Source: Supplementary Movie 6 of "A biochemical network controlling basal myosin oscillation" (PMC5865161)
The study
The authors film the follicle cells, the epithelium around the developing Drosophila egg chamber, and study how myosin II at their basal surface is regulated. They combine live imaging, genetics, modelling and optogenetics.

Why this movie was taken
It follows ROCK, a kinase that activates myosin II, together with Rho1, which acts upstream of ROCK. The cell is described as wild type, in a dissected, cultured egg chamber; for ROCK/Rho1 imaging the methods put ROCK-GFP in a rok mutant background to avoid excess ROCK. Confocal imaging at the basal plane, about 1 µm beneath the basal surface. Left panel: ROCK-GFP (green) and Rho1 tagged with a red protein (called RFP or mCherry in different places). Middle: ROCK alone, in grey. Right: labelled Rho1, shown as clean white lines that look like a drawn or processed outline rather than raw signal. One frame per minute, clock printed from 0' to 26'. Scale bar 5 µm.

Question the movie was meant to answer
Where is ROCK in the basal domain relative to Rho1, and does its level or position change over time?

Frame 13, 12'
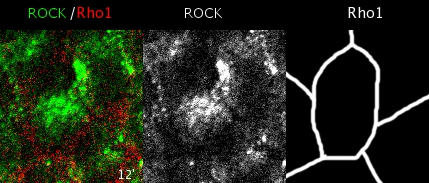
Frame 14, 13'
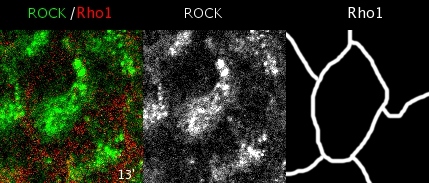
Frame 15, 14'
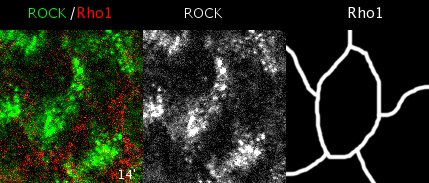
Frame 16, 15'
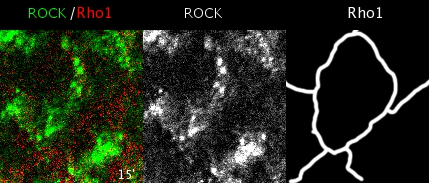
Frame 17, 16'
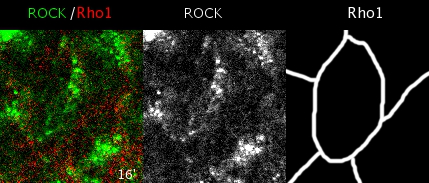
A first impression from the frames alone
Successive medial ROCK pulses sweep along the same oblique path in the same direction, rather than appearing and fading in place. Seen: at 11'-12' the medial cloud sits next to the lateral cluster. Its brightest part then shifts step by step toward the lower tip (13', 14', 15'), ending as a faint strand at 16'. By eye against the scale bar this is roughly 4 µm in about 4 min. At 22'-25' a second medial domain lies on nearly the same oblique line, and its signal again ends at the lower tip. The 5' cloud starts on the same line but fades without a clear sweep. Stationary-looking puncta in the flanking cell drift only about 2-3 µm over the whole movie, so drift in the same direction is much too slow to explain it. Inference: each pulse may be a polarised travelling front (activation spreading with inhibition behind it), or contracting actomyosin may carry ROCK along a fixed cell axis. The notes describe the 13' shift but not its repetition along one track. Caveats: only two clear sweeps in one cell, and the 22' domain grew around its own focus near the lower tip, so the second may be condensation toward that tip rather than a front starting at the border.

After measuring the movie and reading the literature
ROCK pulses sweep across cells; direction can flip
In fly egg-chamber cells a pulse of the enzyme ROCK can sweep across the cell base within a few minutes, as the authors already reported, but a repeat in the same direction is not established in the filmed cell, and in one other cell the fourth of four pulses ran opposite to the first two.

First, what came out against the claim or could not be tested. Only 1 of 3 pulses in the filmed cell is a clear sweep, so a repeated sweep in one direction is not established. There is no z-stack, sampling is once a minute, and the egg-chamber axis is not marked. Mechanism is untested here.

Follicle cells pulse ROCK, the kinase that activates myosin II, at their basal surface. Between 11' and 15' the medial cloud leaves the lateral ROCK cluster and travels towards the lower tip. Distance bins peak progressively later, and the near side dims while the far side brightens. The centroid moves at 0.70 µm/min (0.52 to 0.88), while the lateral cluster, the left puncta and a synthetic standing pulse stay near zero. At 22' the cloud appears over several micrometres at once. Its edge creeps outward, but the centroid slope includes zero and its end crosses the drawn outline. The 5' pulse extends along the same line and fades. The path recurs; the directed sweep is not shown to.

Movie 2, another cell, has four pulses. Two sweep to the upper right (+1.26 and +1.31 µm/min), one nearly stands (-0.09; -0.21 to -0.51 in other windows or masks), and one sweeps to the lower left (-1.24). The reversal survives 18 settings, removal of neighbouring puncta and drift correction, and synthetic standing pulses stay within 0.07. Myosin moves with the same sign. Against this, adding the dim last frame removes the slope of the first pulse, and the fourth is cut off by the end of the movie. In Movie 7 two faint pulses have opposite slopes, but the result is not robust. A constant direction thus fails in the one cell that tests it clearly.

Inward propagation is the source paper's own result. The text cites this movie for it, Fig. 4 shows this cell with flow arrows and its three intensity peaks, and Fig. 5h-j and Supp. Fig. 6i model a front launched from one side. The Supplementary Note says this mimics observed one-sided starts and leaves their origin open. The 'polarised front with inhibition behind' is therefore the authors' model. Contraction carrying ROCK was raised in review and argued against in the text; these pixels cannot decide.

Supplementary Figs 3, 5 and 7, opened for this check, show intensities, FRAP and cluster areas, not pulse direction. What is left as new is small: in one cell, the axis stays while the direction changes between pulses. Kymographs from many cells would test it.

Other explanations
1. Contracting myosin carries ROCK, about 0.15. For: ROCK and MyoII centroids move together. Against: ROCK leads MyoII by about 1 min, lateral MyoII diffusion is low (Supp. Fig. 5), and the authors exclude contraction as trigger. Not separable in these pixels.
2. Fixed one-way track in each cell, about 0.07 as a general rule. For: three Movie 6 pulses share one oblique line. Against: 1 of 3 clear sweeps there, and reversal in the Movie 2 cell. For the Movie 6 cell alone it cannot be excluded.
3. Neighbouring patches rising at staggered times rather than one moving front: about 0.2 for 11'-15', about 0.6 for 22'-25'. One frame per minute does not separate this from a front.
4. Tilted or shifting focal plane, about 0.05 for 11'-15'. Against: stable lateral cluster and red level. Cannot be closed without a z-stack.
5. Sample drift, below 0.02: 0.04-0.14 µm/min for static features in Movie 6; the Movie 2 reversal remains after drift correction.

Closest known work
Nearest: PMC5865161 (opened; the source). Same: junction-to-medial ROCK flow, start on one side, modelled directed wave. Left as new: only that direction can change between pulses of one cell (n = 1 clear cell). PMC5399299 (opened with keywords): same topic, abstract on basal junctional Rho1 and medio-basal ROCK; no travelling or directional pulse found. PMC4759631 (opened with keywords): flapwing and basal myosin oscillation; no flow or wave passage found. PMC11001887 (opened with keywords): tissue-scale posterior-to-anterior expansion wave, not a pulse within a cell. PMC7263567 (opened with keywords): nothing matching. PMC9206115, PMC5783953, PMC10659369: search abstracts only, not opened; Rho or actomyosin waves and fronts elsewhere.

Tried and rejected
A rank-1 'standing pulse' test rejected standing behaviour for all three Movie 6 pulses (0.82, 0.80, 0.87 against null lower bounds 0.875, 0.949, 0.907), including those without a clear sweep, so it does not discriminate and is not relied on. Full-range phase correlation in Movie 2 gave spurious 22-39 px shifts; replaced by stepwise correlation. A Movie 6 centroid without an axis mixed in the border patch. Movie 7: the rising half of pulse 1 alone (0-based frames 6-9) gives +0.36 with CI through zero; the signal is a faint residual over bright static puncta, and the region was set by eye. My first statement that Movie 2 pulse 3 stands still is narrowed to 'nearly standing'. Could not be run: z-stack, faster sampling, photoconversion, more cells, egg-chamber axis (not marked). Movie 8 (LARIAT) not opened; no Rhosin movie is supplied.

